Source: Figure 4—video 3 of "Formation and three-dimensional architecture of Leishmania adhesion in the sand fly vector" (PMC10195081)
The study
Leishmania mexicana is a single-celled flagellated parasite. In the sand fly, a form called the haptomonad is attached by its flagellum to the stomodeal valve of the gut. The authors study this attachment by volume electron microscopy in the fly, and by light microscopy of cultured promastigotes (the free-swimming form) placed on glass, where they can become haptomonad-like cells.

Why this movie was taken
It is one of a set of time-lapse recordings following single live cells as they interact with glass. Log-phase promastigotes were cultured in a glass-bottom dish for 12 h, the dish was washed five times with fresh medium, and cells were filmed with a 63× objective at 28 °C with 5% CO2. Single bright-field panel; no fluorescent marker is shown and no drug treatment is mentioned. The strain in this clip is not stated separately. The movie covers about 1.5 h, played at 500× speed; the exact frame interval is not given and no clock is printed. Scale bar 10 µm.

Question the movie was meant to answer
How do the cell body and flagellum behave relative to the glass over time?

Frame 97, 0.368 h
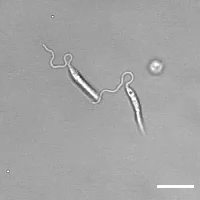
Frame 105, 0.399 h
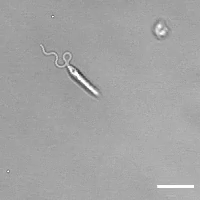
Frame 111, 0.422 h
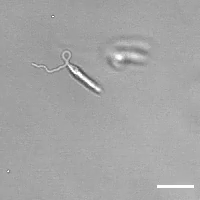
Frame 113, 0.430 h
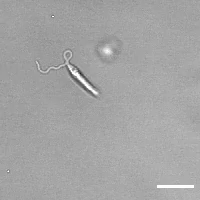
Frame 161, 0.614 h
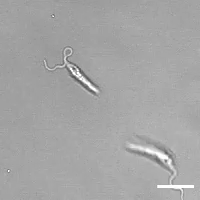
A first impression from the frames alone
About 50 minutes of anterior-end anchoring with a long, thin, mobile flagellum, then full release. Seen: from about 0.40 to 1.20 h the anterior tip stays within about half a micrometre while the posterior, loop and outer flagellum all move. The hold then fails, and the flagellum reopens within about 1 µm of its earlier length. Known: haptomonads attach by a short, enlarged flagellum with a filament-rich plaque. Inference: this is a long-lived but reversible adhesion state at or near the flagellum's exit that comes before, or falls short of, flagellar remodelling. It would separate gripping from shortening as two independently controlled steps.

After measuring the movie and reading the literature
A parasite grips glass, then lets go
One Leishmania cell held one spot on glass for about an hour, with its flagellum folded into a loop but not visibly shortened, and then let go; the paper itself shows this same cell as its example of early, reversible attachment.

Leishmania cells become the attached haptomonad form by gripping a surface with the flagellum and later shortening it. The finding says one cell was anchored at its front end for about 50 minutes with a long flagellum, then let go. No adhesion marker or contact imaging exists for this movie, so what makes the grip, and whether grip and shortening are independently controlled, cannot be tested here. Everything below rests on one cell.

The event is real. After removing under 1 um of drift, the front end scatters by about 0.2 um per axis in frames 105-290, against over 2.5 um before; the posterior moves more. A closed loop is detected in 188 of 188 distinct images from frame 97 to 322, in none of 21 before and none of 3 after. The paper's 10-minute panels fall 36 frames apart, so the hold lasts about 60 minutes.

The location needs correcting. While the body is still micrometres away, the flagellum crosses one glass spot in 10 of 11 images in each of two successive windows, more than jittered controls allow (p=0.001). That spot lies about 10 um out along the flagellum; the body later docks there and the slack becomes a loop. The outer arm then falls from 11 to 5 um, so the flagellum appears to feed through the grip. Near the end the base stays while the crossing swings away, so contact near the exit is then plausible.

Flagellar length is less certain than the finding says. Automatic medians are 19.2 um before and 18.4 um after, but only three images follow release, spanning 17-22 um, and hand traces suggest a 2-3 um loss. Gross shortening is excluded; slight shortening is not. A body-pivot fit also failed to place the pivot at the tip.

The source paper reports the main point. Figure 4C is this cell, labelled as reversible adhesion. The text describes adhesion anywhere along the flagellum, sliding, loops in 7 of 10 cells and detachment before disassembly in 3 of 10. Of two other live movies, one repeats the loop and docking, and neither shows release. Supplements 1-3 to Figure 4 and the checklist add nothing on release. A later paper shows adhesion proteins at the first contact and the body moving to it.

What is left is one detail: the loop stayed closed in 9 of 9 images while the cell moved 6-8 um after losing its spot. Self-adhesion of the flagellum is one reading; a twist is another. The finding as stated is already published with this movie.

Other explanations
1) Tangled flagellum only, no glass contact (0.03): against, the fixed glass spot precedes the loop (0 of 21 images looped in f60-84), and in f312-320 the cell moves with the loop still closed. 2) Debris trap (0.04): the visible speck at about (76,70) is some 3 um from the spot, and no speck is detected at the spot in empty frames; sub-resolution material is not excluded. 3) Drift, focus or frame artefact (<0.01): drift measured and removed, duplicates handled. 4) Body surface rather than flagellum holds late on (0.1): the pivot fit (0.65 of body length) is formally for it but unreliable. 5) Flagellum sticking to itself as well as to glass (0.4, compatible with the main explanation): loop closed in 9 of 9 images of f312-322; a mechanical twist or sliding glass contact could look the same.

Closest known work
Nearest: PMC10195081 (source, opened), same cell and same conclusion; what is left is only the per-frame measurement and the release order in 1 cell. PMC11322530 (opened, passages): L. mexicana KIAP1/KIAP3 appear at the first contact, which stays fixed while the body moves to it; some cells adhere where the flagellum emerges; no release in the passages read. PMC13416946 (opened, passages): KIAP4 at initial adhesion points in the same five stages. PMC11520290 (opened, passages): Crithidia adheres near the flagellar base before shortening; one of a pair may detach and swim away; no loop in the passages read. PMC5957336: search hit only, not opened.

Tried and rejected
First segmentation merged loop with body and gave a false 1.6 um tip spread, replaced in a check. Pivot fit at 0.65 of body length not used because of loop errors. Body-length jump at loop onset is a segmentation artefact. Debris at the speck tested and set aside. Ridge script failed, rerun; its dilated 100% occupancy had no control and was replaced by the undilated, jitter-controlled test in a check. Hand-traced lengths disagree by 2-3 um with the automatic ones; both are reported.

